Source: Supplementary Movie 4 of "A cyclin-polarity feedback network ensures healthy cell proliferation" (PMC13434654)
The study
The authors alter the lipid-binding sites of Bem1 and Cdc24, two proteins that activate the polarity GTPase Cdc42 at the plasma membrane, in Saccharomyces cerevisiae (mutant bem1lip cdc24lip), and ask how this affects polarity and the cell cycle.

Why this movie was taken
It follows two cyclins in single living cells, after G1 arrest with alpha-factor and release. Cyan is Clb5-sfGFP (S-phase cyclin); magenta is Clb2-2xmScarletl3 (M-phase cyclin); white is where the two colocalise. Grey is the transmitted-light (DIC) image of the cells. Three panels: A, wild type; B and C, two examples of the mutant. Fluorescence is a maximum-intensity projection of a z-stack. Clocks are hours:minutes; in the last frame they read 02:50 (A), 03:15 (B) and 04:20 (C), so A and B seem to stop earlier. The frame interval works out at about 5 min (not stated). Scale bar 5 µm.

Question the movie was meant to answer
When is each cyclin signal visible in a cell, for how long, and does this differ between wild type and mutant?

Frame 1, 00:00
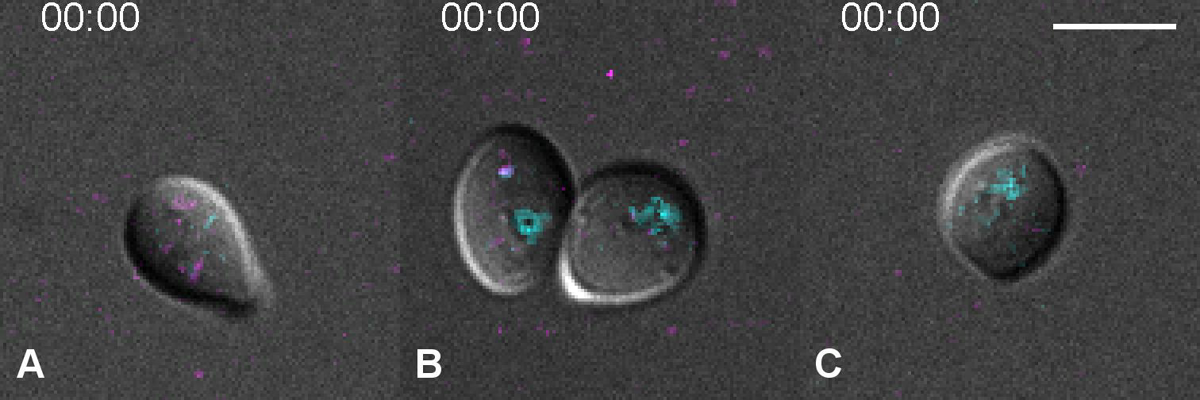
Budding yeast commits to one growth site by activating the GTPase Cdc42 on a patch of plasma membrane: Cdc24 is its exchange factor, and Bem1 is the scaffold that holds Cdc24 near active Cdc42. The same machinery normally guides the mating projection under alpha-factor and later the bud, though not necessarily at the same place. The pheromone also holds cells in G1 by blocking G1 cyclin-Cdk1, so Clb5 should be low and Clb2 absent. After release, Clb5 normally accumulates in the nucleus to drive DNA replication, then Clb2 drives mitosis and is destroyed at exit. The experiment asks whether weakening the lipid binding of Bem1 and Cdc24 changes this timing.

All cells are unbudded, consistent with G1. The wild-type cell tapers into a projection, so its polarity machinery has focused growth at one site. The mutants are rounder, with at most a blunt corner, suggesting that they focused growth poorly. Clb2 shows no convincing nuclear signal anywhere, only specks like those outside the cells. The wild type has almost no Clb5 signal, whereas the mutants hold faint, irregular internal patches. These could be early nuclear Clb5, but vacuolar or autofluorescent signal is possible too; a later rise and fall would help to decide.

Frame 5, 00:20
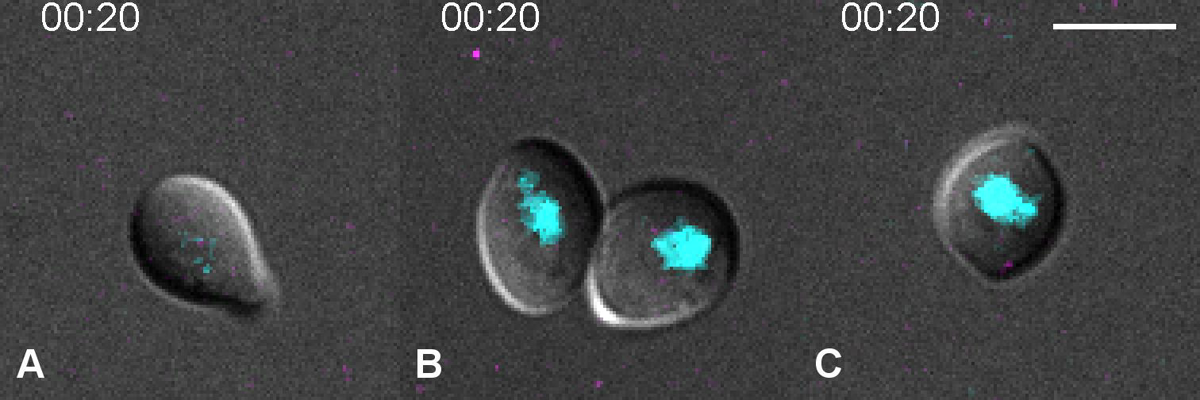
The mutant cells are building up Clb5 while the wild type has barely begun. In all three mutant cells the faint patches strengthen over 20 minutes into one compact, bright mass about the size of a nucleus. This steady rise argues against the vacuolar or autofluorescent signal I considered earlier and fits nuclear Clb5. The cells have probably passed Start: once pheromone inhibition lifts, G1 cyclin-Cdk1 switches on the SBF/MBF genes, including CLB5. Replication need not have begun, because the inhibitor Sic1 can hold Clb5-Cdk1 inactive.

The wild-type cell keeps its projection and shows only scattered weak Clb5 specks, close to noise. The mutants' head start could reflect a leakier arrest, as Bem1 and Cdc24 also work in pheromone signalling, or simply cell-to-cell variation in recovery.

No mutant shows a bud, although budding normally starts near this stage, so a polarity delay is possible but unproven. Clb2 remains undetectable, consistent with no cell having reached mitosis.

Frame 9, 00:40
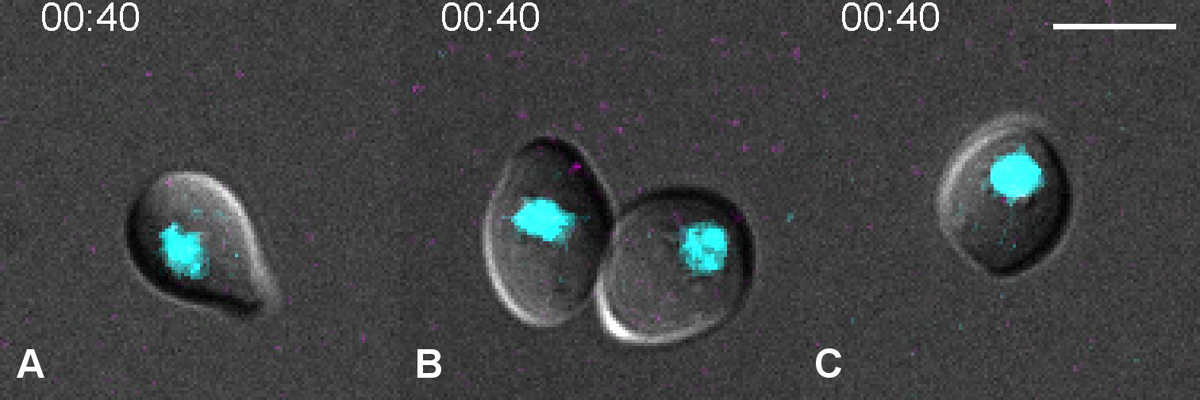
The wild-type cell is now passing Start too. Its scattered Clb5 specks are still sparse at 00:25, gather from 00:30 and form one bright, nucleus-sized mass in the cell body by 00:40. A rise this quick fits the positive feedback known at Start, in which G1 cyclin-Cdk1 inactivates the repressor Whi5 and so drives more SBF/MBF transcription, with new Clb5 imported into the nucleus. The wild type lags the mutants by roughly 20 minutes, which still suggests a leakier arrest or faster recovery in the mutants, though so few cells cannot establish it.

The mutants hold Clb5 in a compact nuclear mass throughout, without a clear fall. The display looks saturated, so a further rise would be hidden. They remain unbudded despite at least 20 minutes of strong Clb5, so S-phase cyclin accumulation does not depend on a visible bud. The wild type is also unbudded, but it has only just turned Clb5 on. Clb2 is still at background in all cells.

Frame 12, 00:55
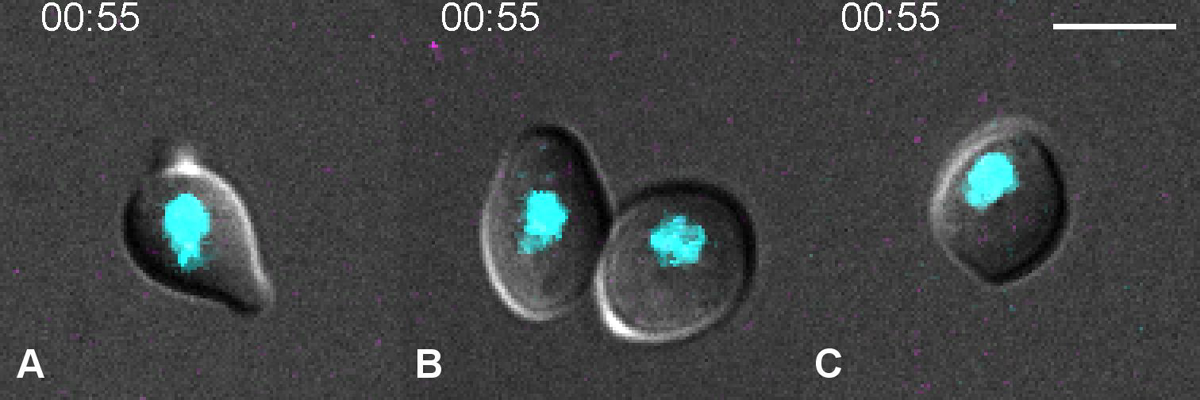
The wild-type cell has now started to bud: a small protrusion appears on its rounded end at 00:55, absent at 00:45 and at most hinted at by a cortical brightening at 00:50. It emerges about 15 minutes after Clb5 filled the nucleus, as expected if G1 cyclin-Cdk1 triggers Cdc42 polarisation and Clb5 synthesis in parallel. The bud lies away from the old projection, so the cell has not simply reused its pheromone-induced site. Cdc42 has probably been activated afresh there, perhaps guided by Rsr1 landmarks.

All three mutant cells remain unbudded, after about 35 minutes of strong Clb5. This strengthens the case for a polarity delay: cyclin accumulation has proceeded, while weakened membrane binding of Bem1 and Cdc24 probably hinders a stable Cdc42 patch. The nucleus of the rounder cell in B shifts inward, perhaps moved by cytoplasmic microtubules. Clb2 stays at background everywhere.

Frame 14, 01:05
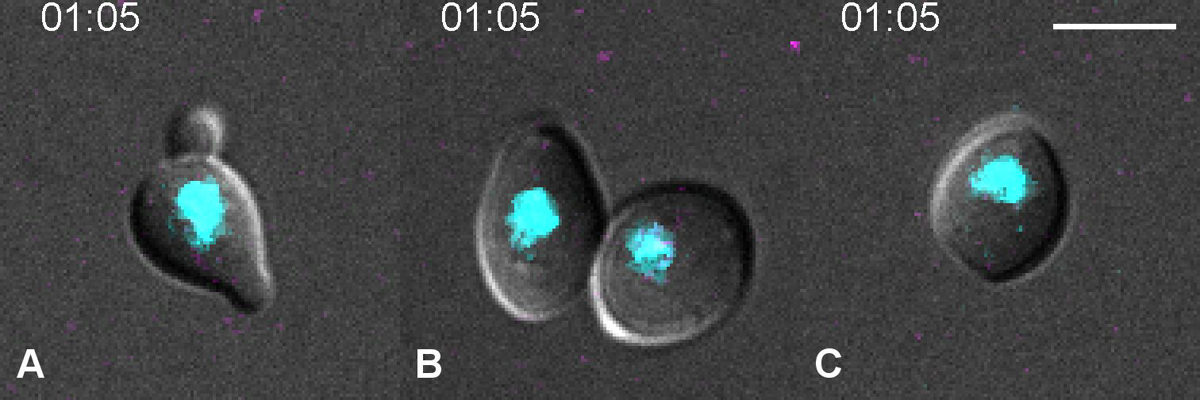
One mutant cell is probably starting to make Clb2, although it has no bud. In the rounder cell of B, a few Clb2 pixels overlap the Clb5-filled nucleus at 01:00 and again at 01:05. They are barely above the background specks, but their persistence as the nucleus shifts toward the neighbouring cell argues against chance noise. In wild-type yeast, Clb-Cdk1 activates Fkh2-Ndd1, which switches on CLB2, so this cell may be leaving S phase about 45 minutes after its Clb5 became strong. Clb2 presence does not prove mitotic entry: the morphogenesis checkpoint kinase Swe1 can hold Clb2-Cdk1 inactive when budding fails.

The wild-type bud has grown from a nub into a rounded bud about 2 µm across within 10 minutes, so its Cdc42 site is probably directing secretion along actin cables efficiently. Its nucleus keeps Clb5 without convincing Clb2. The other two mutant cells also retain Clb5 and remain unbudded, extending the uncoupling of cyclin accumulation from bud emergence.

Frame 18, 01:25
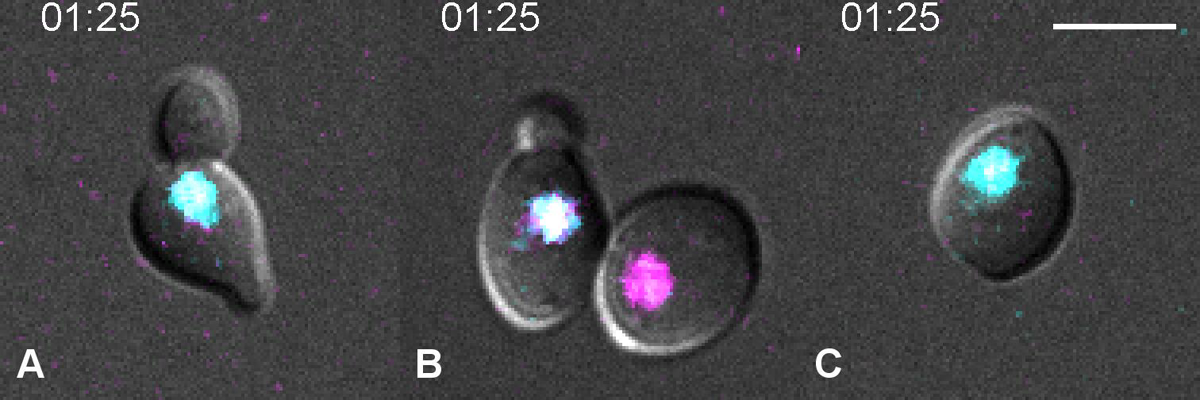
The rounder mutant cell in B has exchanged Clb5 for Clb2 without budding. The Clb2 traces seen at 01:05 become a strong nuclear signal from 01:15 while Clb5 fades, leaving almost only Clb2 at 01:25. Its nucleus remains single and compact, so anaphase is not visible. Clb5 may be falling because its transcription has been shut off and the protein turns over; early APC/C-Cdc20 degradation is an alternative. Swe1 could be restraining Clb2-Cdk1, though the movie cannot show this.

Its elongated neighbour buds at its narrow end: a second rim caps the tip by 01:10 and grows into a clear bud by 01:20, roughly 50 minutes after strong Clb5 against 15 in the wild type. The mutation therefore seems to delay polarisation here, not abolish it. Clb2 joins Clb5 in this nucleus from 01:20.

The wild-type bud enlarges, its nucleus lies near the neck, and Clb2 has just become clear after a trace at 01:20, about 45 minutes after strong Clb5. The rounder mutant took about 55 minutes by the same standard. The cell in C stays unbudded and Clb5-positive, with at most a hint of Clb2.

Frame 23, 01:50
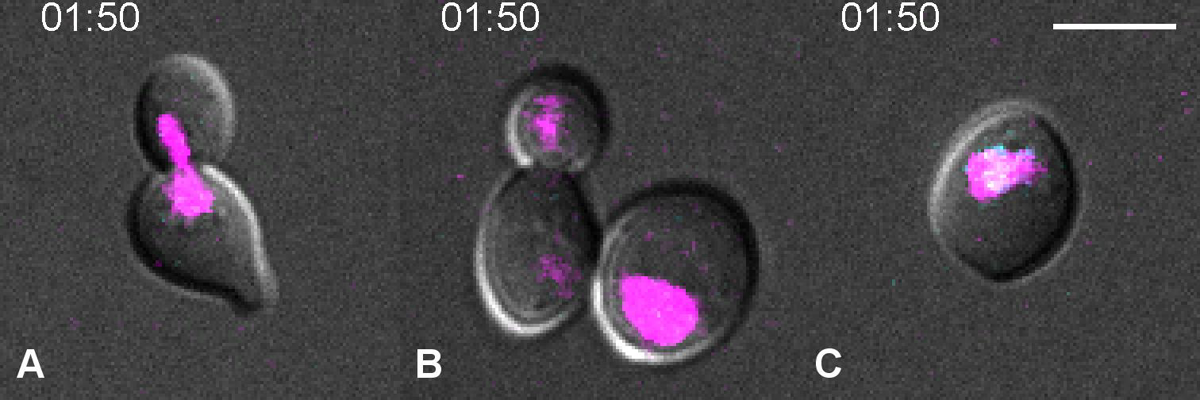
The two budded cells have entered anaphase. In wild type, Clb5 fades from 01:40 and the Clb2-filled nucleus stretches through the neck by 01:50. The elongated mutant gets there first: Clb5 is gone by 01:35, its nucleus enters the bud at 01:40 and fills both mother and bud at 01:45, and by 01:50 Clb2 has nearly vanished from both, probably through APC/C degradation at mitotic exit. Once budded, this mutant cell can therefore divide its nucleus promptly.

In both, Clb5 disappears 5-10 minutes before the nucleus stretches. This fits APC/C-Cdc20, which in yeast destroys Clb5 several minutes before the securin that holds sister chromatids together (PMC4647693).

The rounder mutant, still unbudded, keeps accumulating Clb2 in a single, enlarging mass, 25 minutes after losing Clb5. With no sign of anaphase, the delay probably lies before chromosome separation, where Swe1 restrains Cdk1 when budding fails; the spindle position checkpoint acts later, on an elongated spindle.

In C, Clb2 joins Clb5 from 01:30 and Clb5 wanes by 01:50, also without a bud.

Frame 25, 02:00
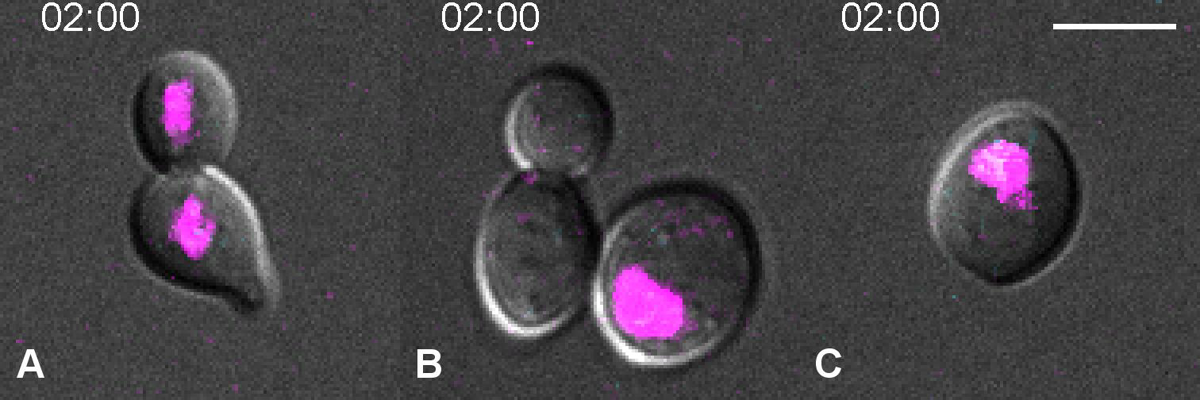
The wild-type cell completes anaphase. Yeast keeps its nuclear envelope during mitosis, so Clb2 stays inside the dividing nucleus and outlines it: two lobes joined by a thin bridge through the neck at 01:55, then separate masses in mother and bud at 02:00. Spindle elongation has probably delivered one chromosome set to each. Both masses retain strong Clb2, so most Clb2 destruction still lies ahead.

The elongated mutant has cleared Clb2 to background in mother and bud by 01:55, about 35 minutes after it appeared. This supports mitotic exit, in which Cdc14 release normally activates APC/C-Cdh1 and Sic1 to end Cdk1 activity. Cytokinesis cannot be judged here.

Its unbudded neighbour still holds Clb2 in one mass, about 45 minutes after the signal became strong. Under the same conditions, then, persistent Clb2 goes with the missing bud. Because the nucleus is undivided, Swe1 restraint before anaphase fits better than spindle-position control, which acts after spindle elongation. The mass has stopped enlarging. In C, Clb5 falls to traces while Clb2 persists, without a bud or clear nuclear division.

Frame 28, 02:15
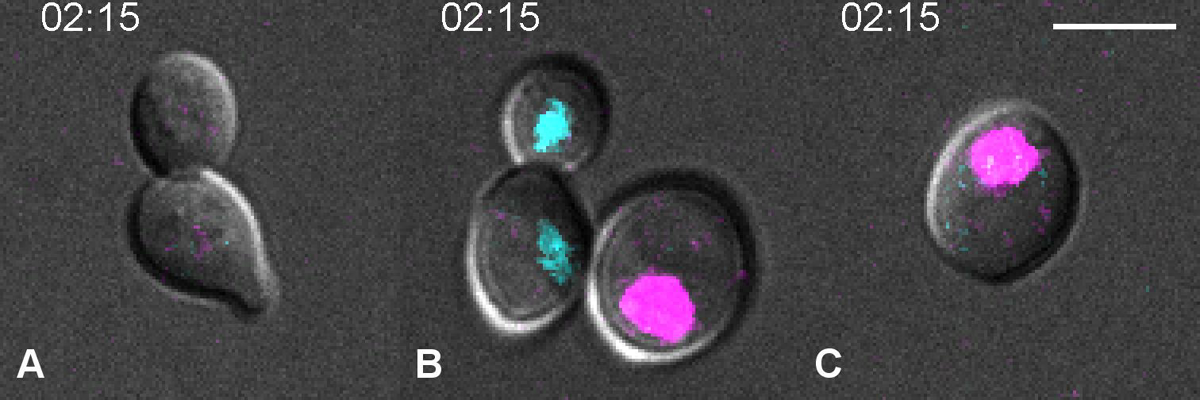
The wild-type cell exits mitosis. Clb2 is strong in both nuclei at 02:00, patchy at 02:05 and at background by 02:10, about 45 minutes after it appeared. The simultaneous loss in mother and bud fits APC/C-Cdh1 destroying Clb2 once the spindle pole has reached the bud and the mitotic exit network has released Cdc14.

The budded mutant has already started its next cycle. Clb5 refills nuclei in both mother and bud from 02:10, about 15 minutes after Clb2 cleared, which confirms that both compartments inherited a nucleus and that Cdk1 activity had reset. The bud's signal is at least as strong as the mother's. Daughters usually pass Start later, but this one does not wait although, at about 4.3 µm across, it is no larger than the wild-type bud, which shows no Clb5. Size alone does not explain its early start.

The two unbudded mutants still hold strong Clb2 in single nuclei, now for about 60 minutes in the rounder cell and 45 in C. Neither rebuilds nuclear Clb5, consistent with a stalled cycle. Both keep growing all round instead of at one point: the rounder cell has widened from about 6 to 7 µm and C from 5.5 to 6.5 µm since release, as expected if secretion continues without a stable Cdc42 site.

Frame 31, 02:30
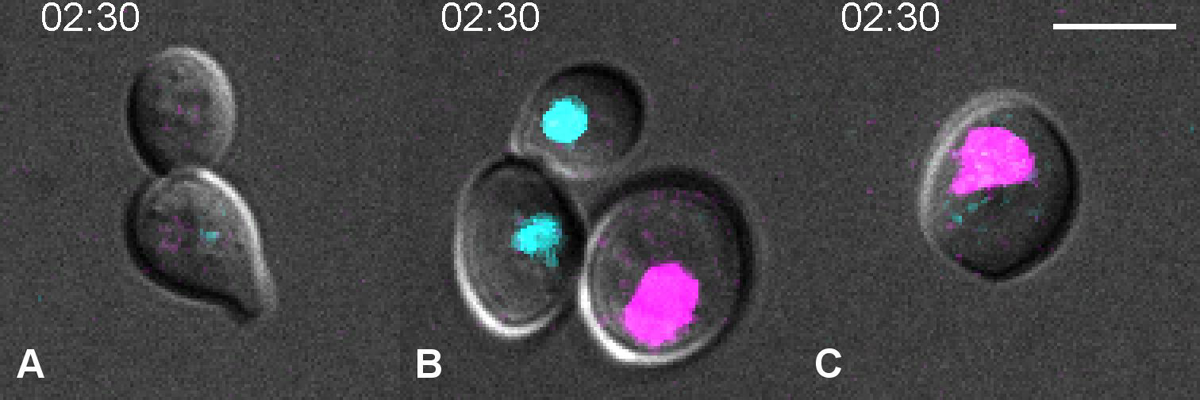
The budded mutant pair is probably two separate cells now. Between 02:20 and 02:25 the daughter swings sideways on its mother, using the old neck as a hinge, as expected once cytokinesis is complete and the daughter begins to digest the septum (normally through Ace2-driven chitinase and glucanases). Clb5 fills the daughter nucleus by 02:20 and still lags in the mother. Neither has rebudded about 20 minutes after Clb5 returned, so the polarity delay may recur, though it is early to say.

The wild-type pair stays essentially in G1; a small Clb5 speck in the mother at 02:30 may be the start of its next rise.

The unbudded mutants keep strong Clb2, now for about 75 minutes in the rounder cell and 60 in C, against 45 in wild type. Their single nuclei elongate and reorient without dividing. Spindle or cytoplasmic microtubule forces could cause this, so the block probably does not freeze nuclear movement, but anaphase remains unproven.

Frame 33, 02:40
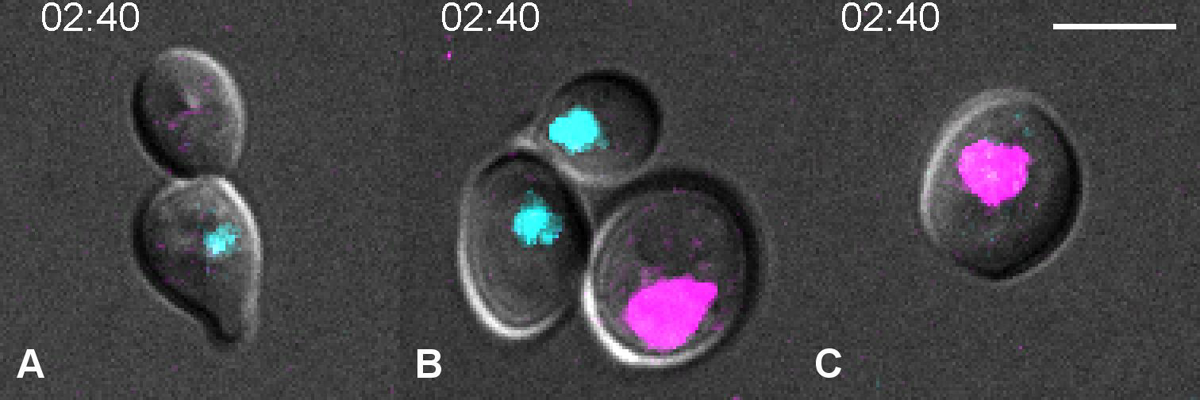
The wild-type mother is passing Start again while its daughter waits in G1. The Clb5 speck I noted at 02:30 spreads at 02:35 and gathers into a compact, nucleus-sized mass by 02:40, about 30 minutes after Clb2 cleared; the daughter stays at background. This is the usual order in budding yeast: daughters are usually smaller, and Ace2 and Ash1, acting in the daughter through CLN3, make it respond as if smaller still (PMC2756959). The mutant pair showed the reverse, its daughter filling with Clb5 first although it is no larger than the wild-type daughter.

Both mutant sisters now hold strong nuclear Clb5 but neither has clearly rebudded, about 20 minutes after the daughter's Clb5 became strong. The wild-type mother budded about 15 minutes after strong Clb5, so a second polarity delay is possible.

The unbudded mutants keep Clb2 for about 85 minutes in the rounder cell and 70 in C. In C the nucleus has become compact again, so its elongation at 02:30 was probably transient deformation, not anaphase. In the rounder cell, the nucleus extends inward, then flattens near the cortex, still undivided.

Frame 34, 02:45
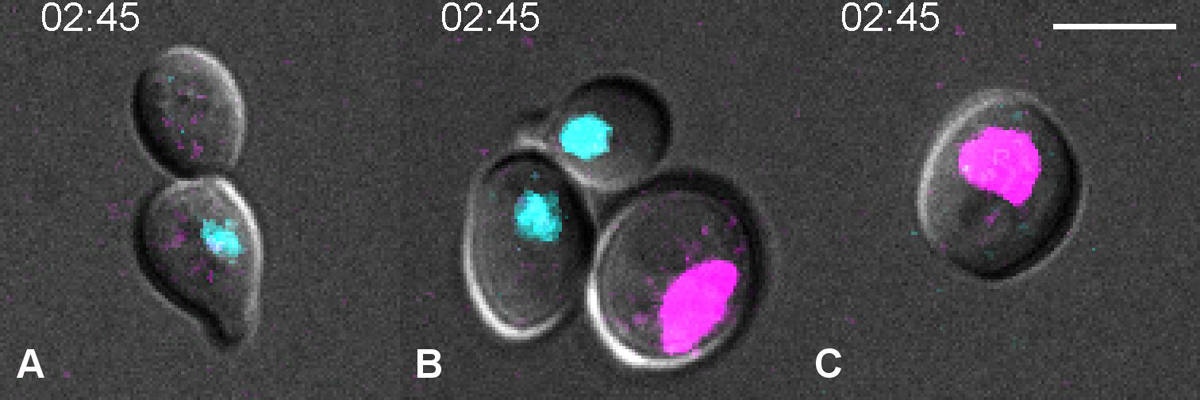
The daughter in the dividing mutant pair is probably rebudding. A small nub with its own rim now projects beside its old neck, where 02:40 showed only a bright junction. In haploid yeast, Rsr1 and the axial landmarks Bud3, Bud4 and Axl2 often direct Cdc42 to a site next to the last division, so weakened Bem1 and Cdc24 membrane binding may still respond to this cue. If the nub persists, budding came about 25 minutes after its Clb5 became strong, against about 50 for its mother's first bud and 15 in wild type, so any delay here is mild. Its mother has Clb5 but no clear bud.

The wild-type mother keeps nuclear Clb5, still unbudded, and its daughter remains in G1.

The unbudded mutants hold Clb2, now for about 90 and 75 minutes. The rounder cell's nucleus stretches along the cortex without dividing, and C's nucleus broadens slightly. Moving but undivided nuclei still fit a block before anaphase, with microtubule forces probably acting on them.

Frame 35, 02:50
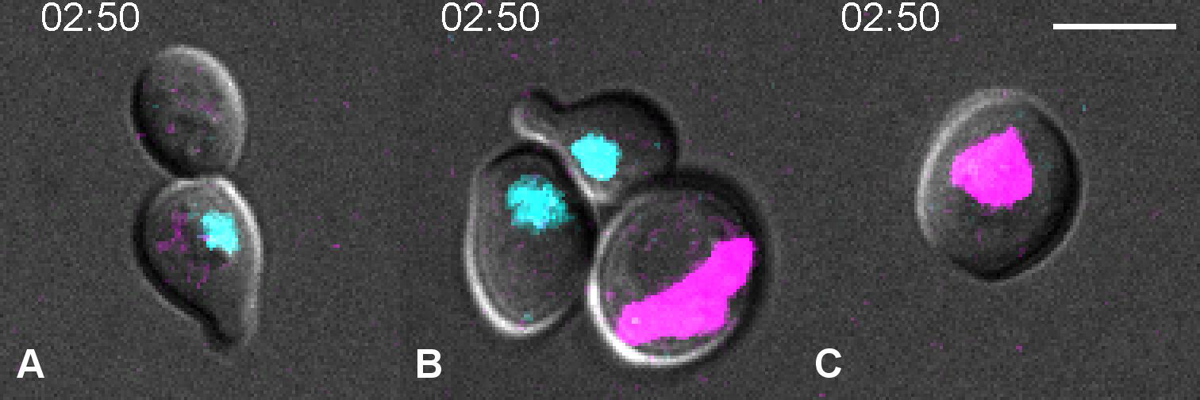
The rounder mutant cell may be starting anaphase without a bud. Its Clb2-filled nucleus lengthens from about 4.5 to 7 µm in 5 minutes and now spans the cell as a bent band, still continuous. This is a larger, faster change than its earlier deformations, and the speed fits an elongating spindle pushing the envelope from inside, though cytoplasmic microtubule pulling remains possible. Separation into two masses would decide it. If this is anaphase, any Swe1 restraint has probably weakened after about 95 minutes of strong Clb2. Continued strong Clb2 does not yet show a spindle-position hold, because wild type also kept it for about 10 minutes after its nucleus began to stretch.

The mutant daughter's nub has grown into a clear bud beside its old neck, confirming that it rebudded about 25 minutes after its Clb5 became strong. Cdc42 polarity is therefore productive here, with little delay. Its mother has Clb5 but no bud.

The wild-type mother's Clb5 condenses further, still unbudded; its daughter stays in G1. C keeps Clb2 in one compact nucleus, now for about 80 minutes.

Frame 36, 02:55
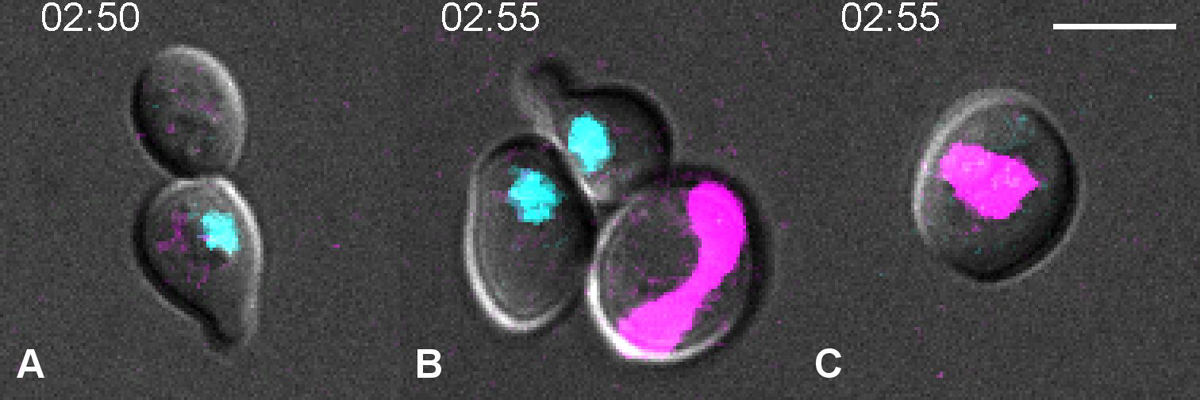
The rounder mutant cell is now probably in anaphase inside a single, unbudded cell. Its Clb2-filled nucleus draws into two lobes joined by a narrower middle and lengthens to roughly 8 µm, with one end swinging along the cortex toward its neighbours. Thinning between two rounded lobes resembles the wild-type nucleus just before its separation at 02:00, and is better explained by an elongating spindle than by pulling on one side. The nucleus bends because it probably has to follow the cell wall and pass around the large vacuole, which could also be squeezing its middle. Both lobes keep strong Clb2, about 100 minutes after it became strong, so mitotic exit has not followed. Only 5 minutes into the stretch this is unremarkable, though no spindle pole can enter a bud and the spindle position checkpoint may soon matter.

C's nucleus spreads into an oblong about 4 µm long, no more than its earlier deformations, and keeps Clb2 at about 85 minutes. The budded mutant daughter and its unbudded mother retain Clb5. The wild-type sequence has ended, at 02:50.

